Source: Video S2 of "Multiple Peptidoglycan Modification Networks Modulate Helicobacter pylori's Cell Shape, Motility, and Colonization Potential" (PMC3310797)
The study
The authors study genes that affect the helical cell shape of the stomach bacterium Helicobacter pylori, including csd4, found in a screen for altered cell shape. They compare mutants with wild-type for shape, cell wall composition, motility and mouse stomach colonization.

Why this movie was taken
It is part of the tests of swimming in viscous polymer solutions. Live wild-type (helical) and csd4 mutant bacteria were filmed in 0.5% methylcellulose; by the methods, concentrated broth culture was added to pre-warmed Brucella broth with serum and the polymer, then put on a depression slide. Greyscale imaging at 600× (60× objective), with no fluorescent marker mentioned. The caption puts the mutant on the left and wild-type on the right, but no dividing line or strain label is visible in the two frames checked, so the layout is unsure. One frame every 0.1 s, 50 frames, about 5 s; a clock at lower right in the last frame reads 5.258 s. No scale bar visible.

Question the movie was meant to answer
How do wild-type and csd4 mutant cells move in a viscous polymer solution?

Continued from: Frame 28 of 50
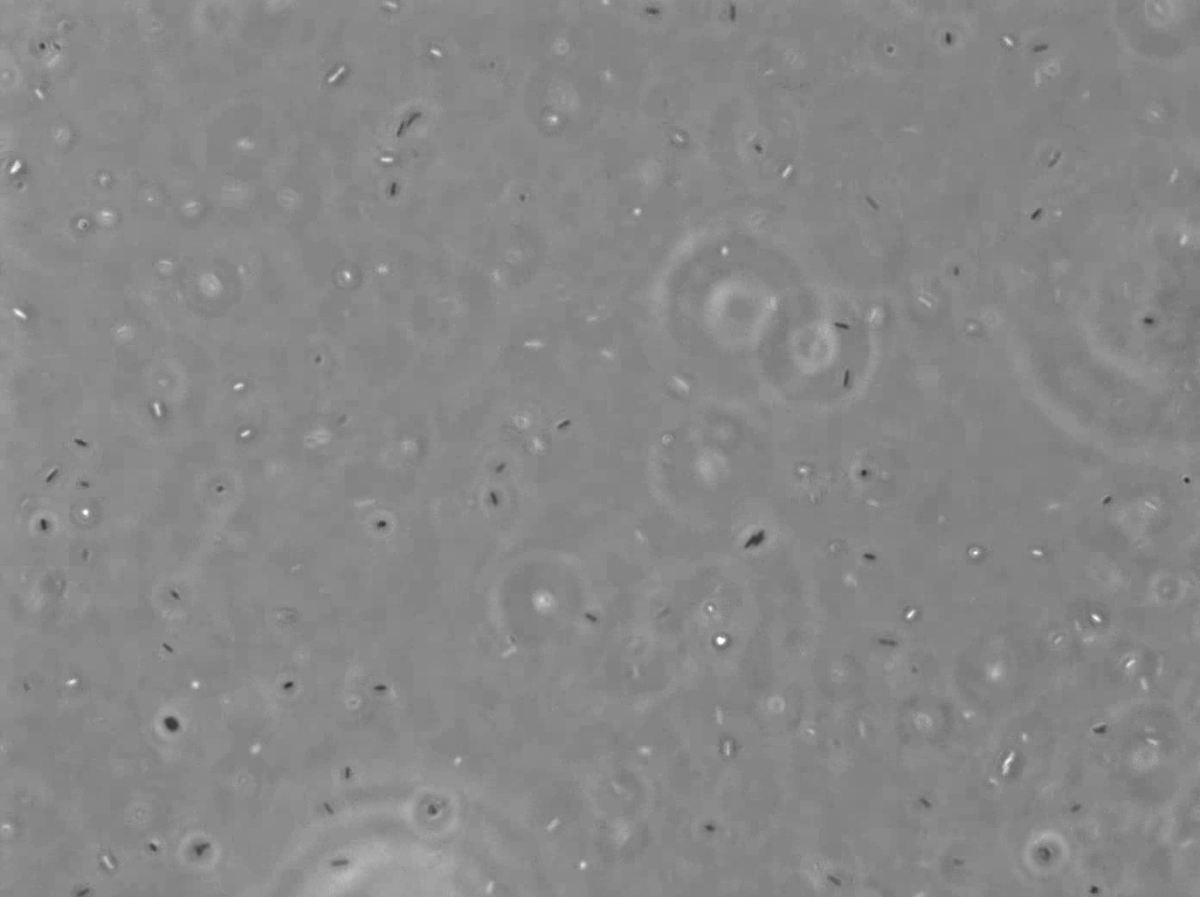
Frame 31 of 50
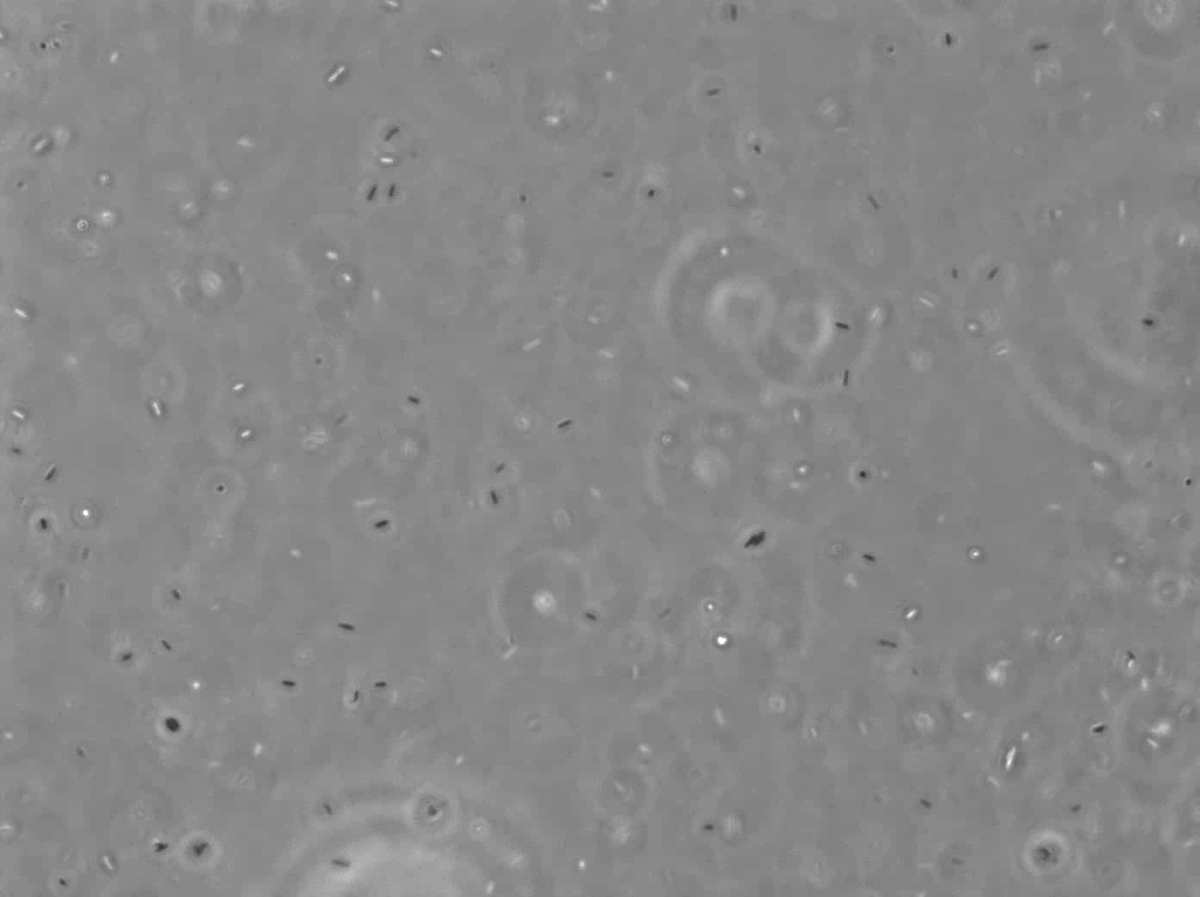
The flagella are driving neighbouring cells at very different speeds even where depth and fluid are about the same. In the upper left, two dark rods lie almost end to end. One then slides past a bright stationary cell at nearly one and a half body lengths per 0.1 s, while the other moves about half a length per step. Both stay dark and mostly in focus, so tilt is unlikely to explain this nearly threefold gap. The slow cell is about a third longer than its neighbours and visibly bent, so it may be a dividing cell or joined pair with extra drag; motor output and flagellar number remain possible. It has crossed the upper field at this same pace since it entered at about 0.3 s, on one steady heading past fixed neighbours, so it is swimming rather than drifting.

Toward the right edge, a dark cell and a blurred one pass in roughly opposed directions without turning, probably at different depths. I can follow no reversal.

The bright clump creeps on at four to five body lengths per second and now overlaps the large ringed body, which stays put. Towing still fits, but flow confined to another depth is not excluded.

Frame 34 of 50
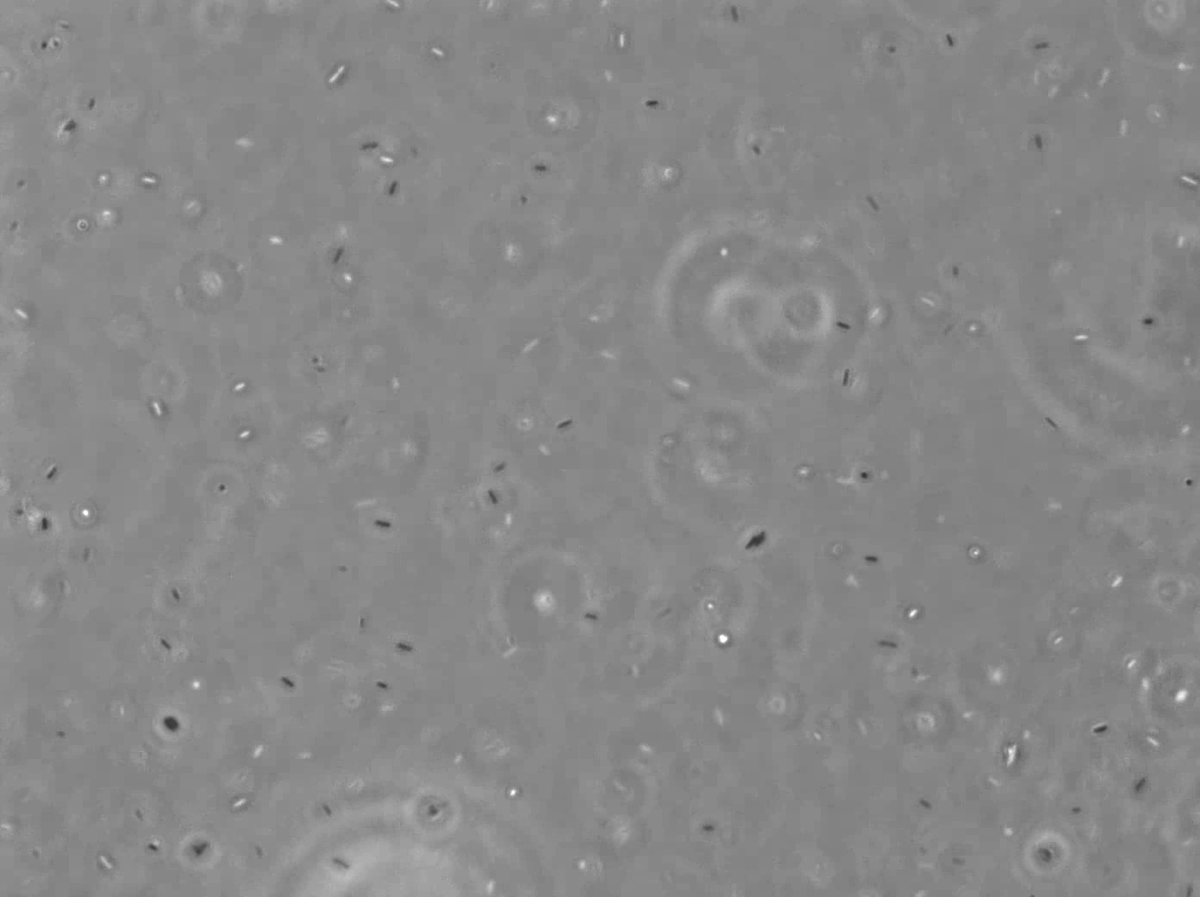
The flagella maintain even thrust as swimmers change depth. In the lower right region, one rod passes from a bright blur through sharp and ringed to dark, yet takes almost identical steps of about 1.3 body lengths per 0.1 s on a straight line. Above it, another cell, coming into sharper focus, takes equal steps about a fifth longer. Steady pace through focus argues against frequent snagging in the polymer.

In the lower left, a fast rod crosses just behind a slower one, within about a body length, and neither turns, suggesting weak interaction or some separation in depth.

The slow upper-left swimmer still advances about half a length per step. Its axis has swung by about 30 degrees toward horizontal within 0.1 s, while its centre keeps to the same course. A turn should have bent the path, so this is probably the bent body rocking as it counter-rotates against the flagella, although ten frames per second is too slow to follow that rotation. I can follow no reversal.

The bright clump moves at a reduced three to four body lengths per second, so its pull, or the flow around it, is less steady than single-cell swimming.

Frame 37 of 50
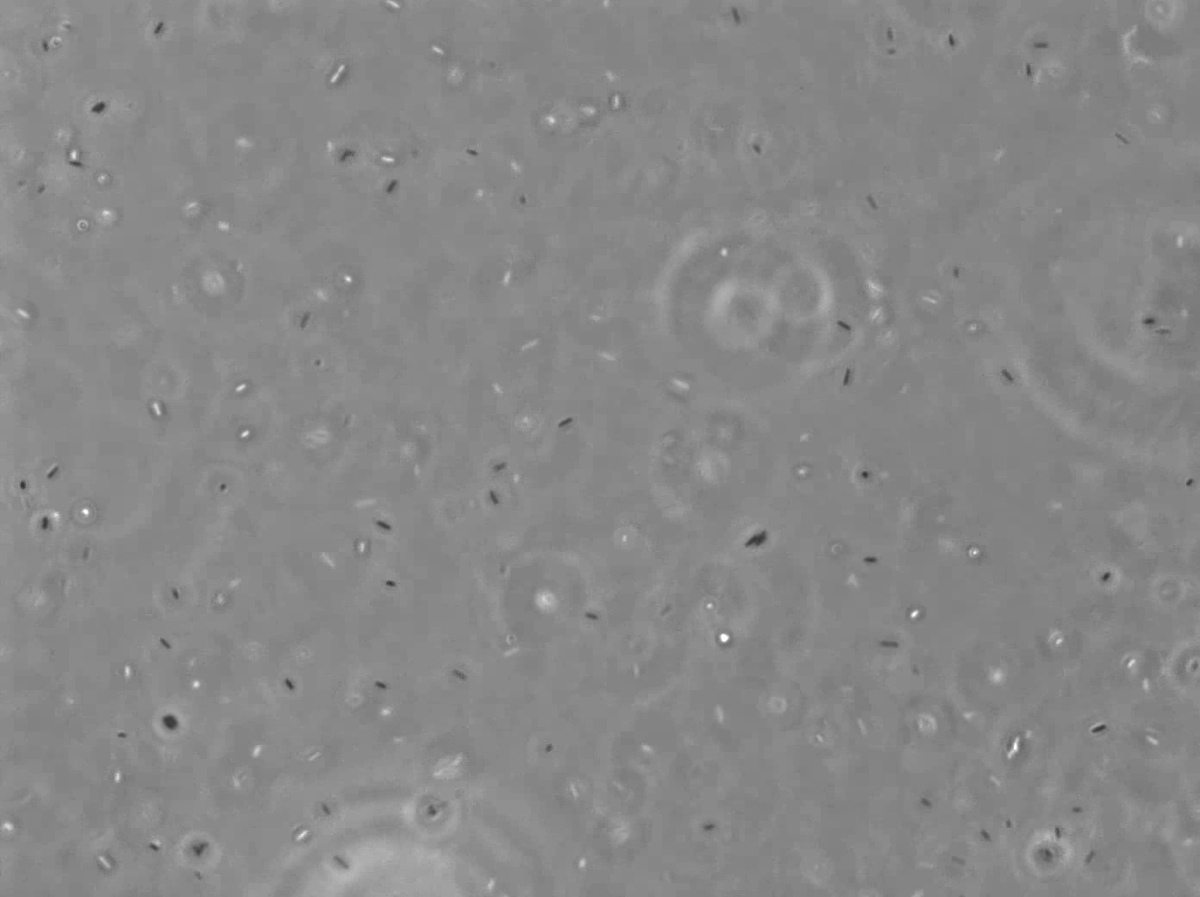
The flagella keep most swimmers at a steady pace, but the pace of different cells spreads widely. Five rods in different parts of the field each take nearly equal steps of about 1.1 to 1.4 body lengths per 0.1 s, on straight tracks. The slow upper-left swimmer still manages only half a length per step. It is not alone: a second bulky dark cell, near the left edge, makes about two thirds of a length, so the slow cells look like the tail of a broad spread rather than a separate class.

Near the top, a rod changes from dark to a bright blur while another swims almost perpendicular across its wake, within about a body length or two in projection. Neither turns or slows, again fitting weak interaction or separation in depth. I still see no reversal.

The slow cell keeps drawing toward the lower left on an unchanged course, and its axis has swung back from near-horizontal to oblique. That return fits body wobble better than a turn. The towed clump creeps on at three to four lengths per second, its ring widening and fading as it moves farther out of focus, while the rods beside it stay fixed.

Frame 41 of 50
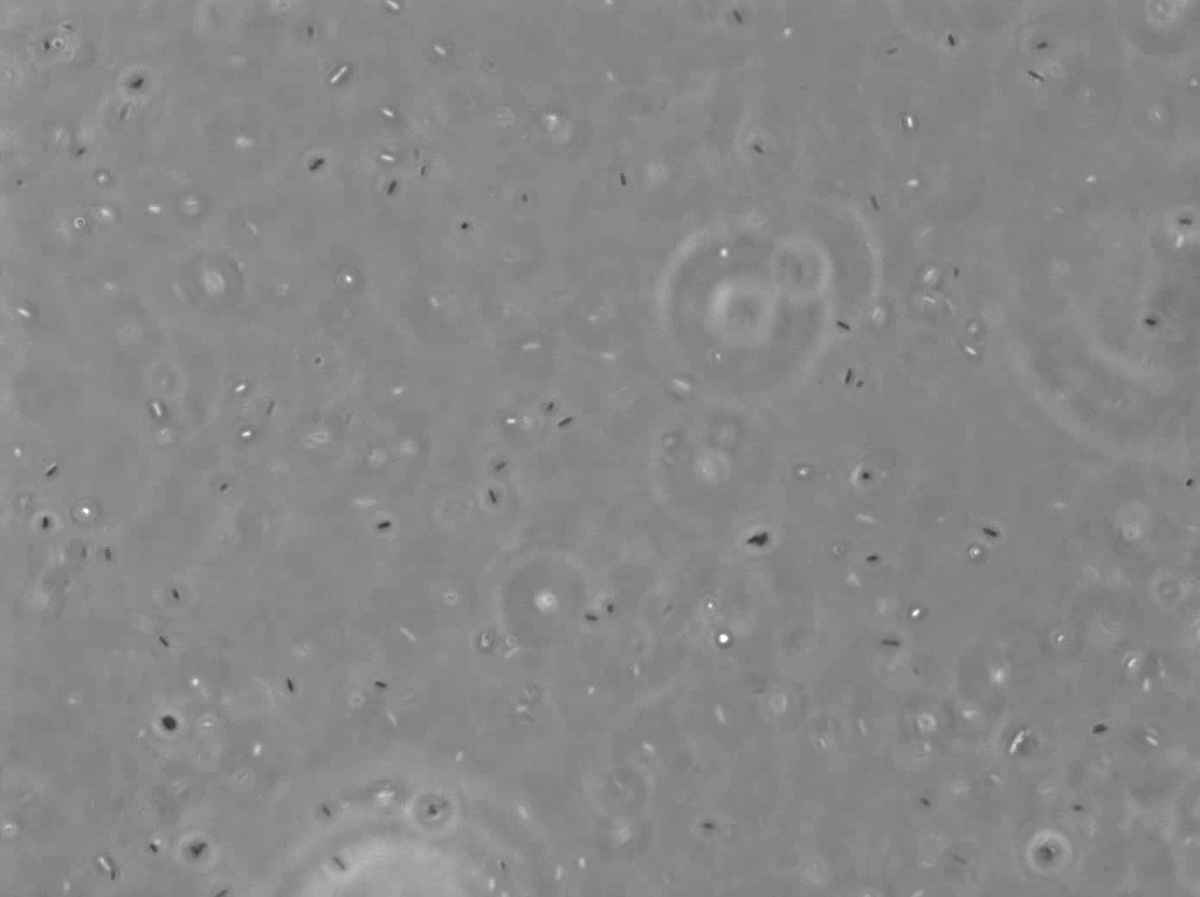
Bulky cells now look like the slow ones, so drag may explain part of the spread in speed. The slow upper-left swimmer continues toward the lower left at about half a body length per 0.1 s. To its left, a second dark body heads the opposite way in even steps of about two thirds of a length. Both look thicker than the quick rods, so each may be a pair or dividing cell pushing more load, although defocus also broadens outlines.

Slimmer rods keep their usual pace. One near the upper centre takes four nearly equal steps of just over one length while passing from bright to dark. Another, farther right, appears to change from dark to bright at a similar speed, as if crossing focus the other way. I can follow no reversal.

The bright clump creeps on at roughly four lengths per second, with its rings widening. Neighbouring fixed rods hold position, consistent with towing.

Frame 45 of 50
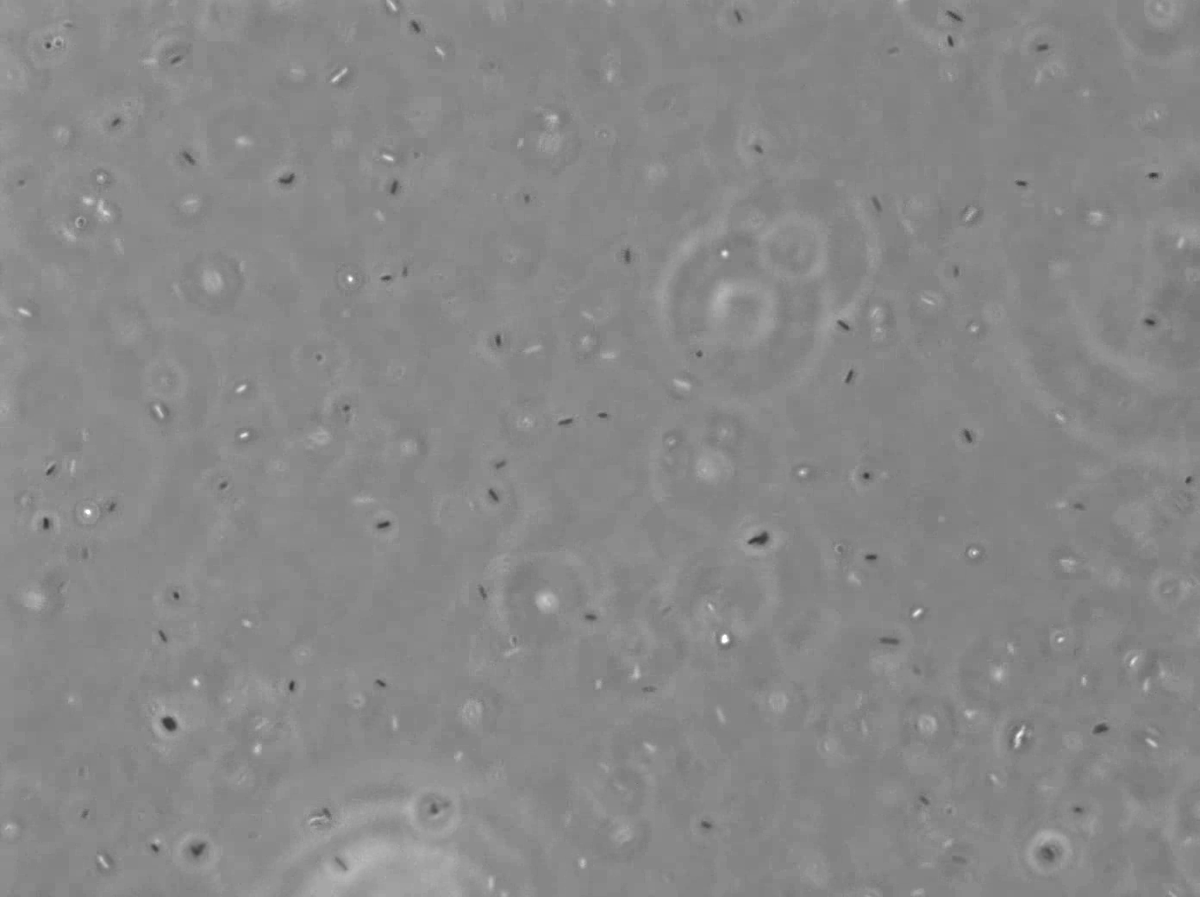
The flagella carry one cell straight past a fixed rod left of centre. The swimmer turns from bright to ringed to dark, yet its steps stay near 1.3 body lengths per 0.1 s, so contact, if any, costs it little. As it draws level, the fixed rod's axis tilts some 15 degrees flatter while its centre stays put. The same rod turned by up to 30 degrees during the first 1.5 s, and fixed rods across the field reorient by similar amounts with or without a swimmer near, so this tilt does not show that the swimmer pushed it. Slow rotational diffusion is probably enough, and fixed neighbours are not held rigidly.

Below it, a dark rod takes even steps of about 1.6 lengths. Against the large ringed body, a compact cell shifts only about one length in 0.4 s while crossing focus, probably swimming nearly end-on.

The slow upper-left swimmer still looks kinked, and its axis keeps rocking about a steady course. Both fit a pair or dividing cell wobbling as it swims, though body curvature is possible. The clump creeps on at about three lengths per second. I can follow no reversal.

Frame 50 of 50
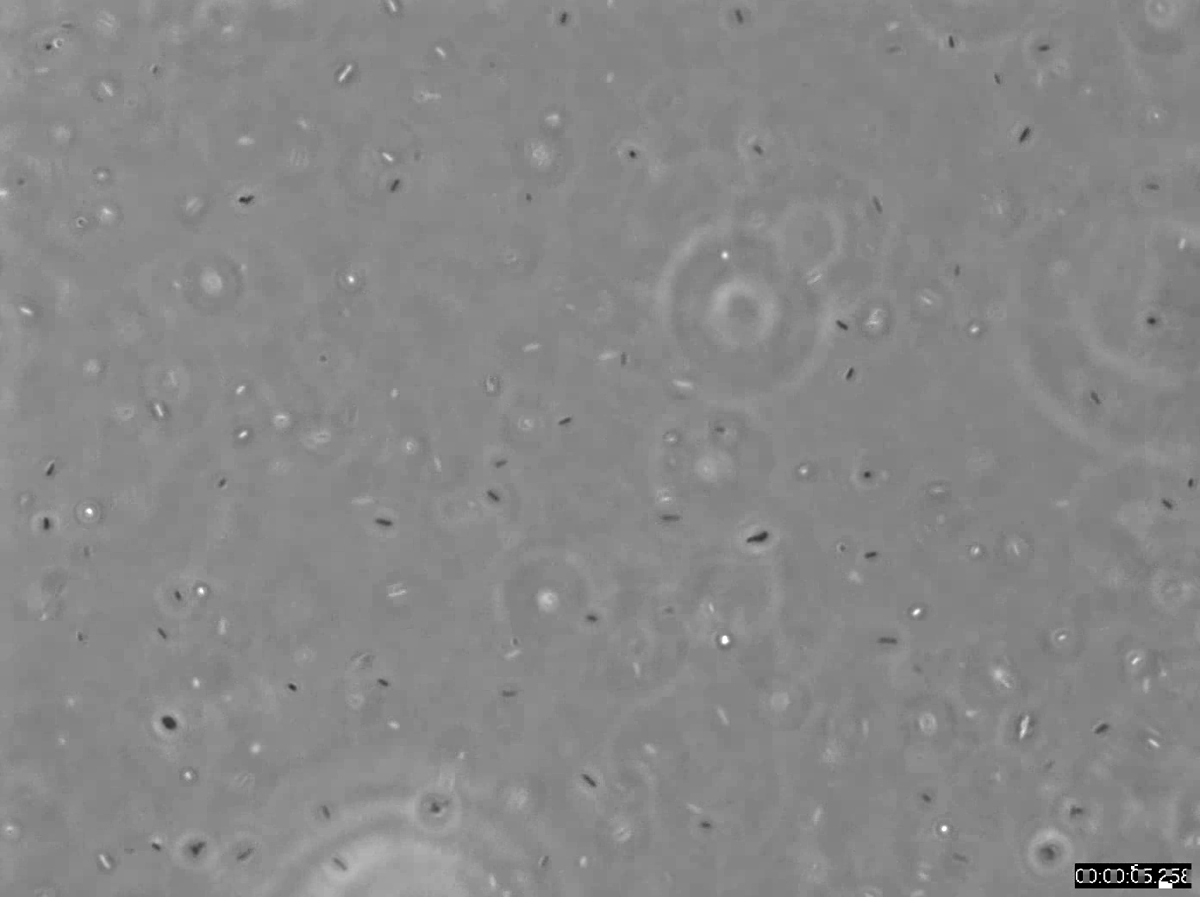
The flagella keep swimmers on steady, straight runs to the end of the movie. Left of centre, a bright rod passes just beside a fixed one and leaves in even steps of about 1.3 body lengths per 0.1 s. The fixed rod swings from nearly upright to diagonal about an almost stationary centre, and keeps turning after the swimmer is several lengths away. This rod has been turning through large angles all along, swinging toward upright before the swimmer came and at times shortening to a dot as it tipped end-on. The swimmer therefore need not have caused the swing. It is probably a cell tumbling slowly by thermal motion; a loose tether or its own motors could also turn it.

Nearby, two compact cells shift only about 0.6 to 0.8 length per step while going from dark to bright, so part of their swimming is through depth. The slow upper-left cell holds half a length per step, and the clump creeps on at about three lengths per second.

Active, sustained propulsion through the polymer is clear, and I followed no reversal. Without strain labels, these tracks cannot show whether loss of Csd4 changes swimming.

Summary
*Helicobacter pylori* swims by spinning polar flagella with ion-driven motors while the body counter-rotates; flagella are not resolved here. The cells began dispersed and randomly oriented in methylcellulose. From the first 0.3 s, one population swam along its own long axis while another stayed in place, arguging against bulk flow. Through to the end (clock 5.258 s), swimmers kept regular, nearly straight runs, mostly 11–17 body lengths per second, with runs typically bending only a few degrees per second. At this scale cells cannot coast, so even steps imply continuous thrust. Rods changed contrast as they crossed focus, often without losing pace. From about 0.3 s to the end, one long, bent swimmer held only about five to six lengths per second; longer cells tended weakly to be slower, so higher drag is likely. Its axis rocked about a constant course, which fits body counter-rotation sampled too slowly to resolve. A bright clump crept at roughly three to five lengths per second throughout, passing fixed rods and defocusing; towing by attached cells is likely but unproven. I saw no reversal in well over three minutes of summed tracks; apparent turns that could be resolved were different cells crossing. In the companion broth movie, swimmers are slower and their paths more curved, in line with reports that moderate methylcellulose raises speed and lowers reversal frequency in this species (PMC10058440).

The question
This movie answers the question partly. It shows that many cells swim steadily in 0.5% methylcellulose while others stay put (frames 1–11), with sustained, nearly straight runs to the end (frames 28–50). It does not show how the csd4 mutant differs from wild-type. No strain label or boundary is visible, helical turns are not resolved, and many swimmers cross the midline without a break, suggesting a single field. Swimmers in the two halves have the same median speed. Slow and fast swimmers were neighbours (frames 15, 28, 31), but that spread cannot be assigned to genotype. In other work the helical shape adds about 7–20% to speed (PMC10058440), less than the cell-to-cell spread here. Tilt, focus and the missing scale also limit speed comparisons. An effect of cell shape is neither supported nor excluded.

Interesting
1. Two clumps move while nearby rods stay fixed. Besides the large bright one, a small cross-shaped group at lower right shifts about six body lengths over the movie. Attached swimmers may tow them, letting clumped cells travel; moderately sure for the large clump, less for the small one. Local flow is the alternative. Test with tracer beads, labelled flagella and non-motile mutants.

2. Many cells, some well out of focus, hold position for all 5 s. Those in focus wander about half as far in a second as slow cells in the broth movie, so polymer-damped diffusion probably explains much of the stillness, without all being stuck to glass. They may be unflagellated, paused or dead. I am sure they stay, unsure why they do not swim. Viability dye, flagellar labelling and longer filming would separate these.

3. Fixed cells turn in place. One left of centre tumbles through large angles all movie, even tipping end-on, and passing swimmers cause no clear extra turning in fixed rods. Thermal rotation is the likeliest cause, with tethering or weak motor activity possible; moderate confidence. Faster imaging with and without a motor-depolarizing uncoupler would test this.

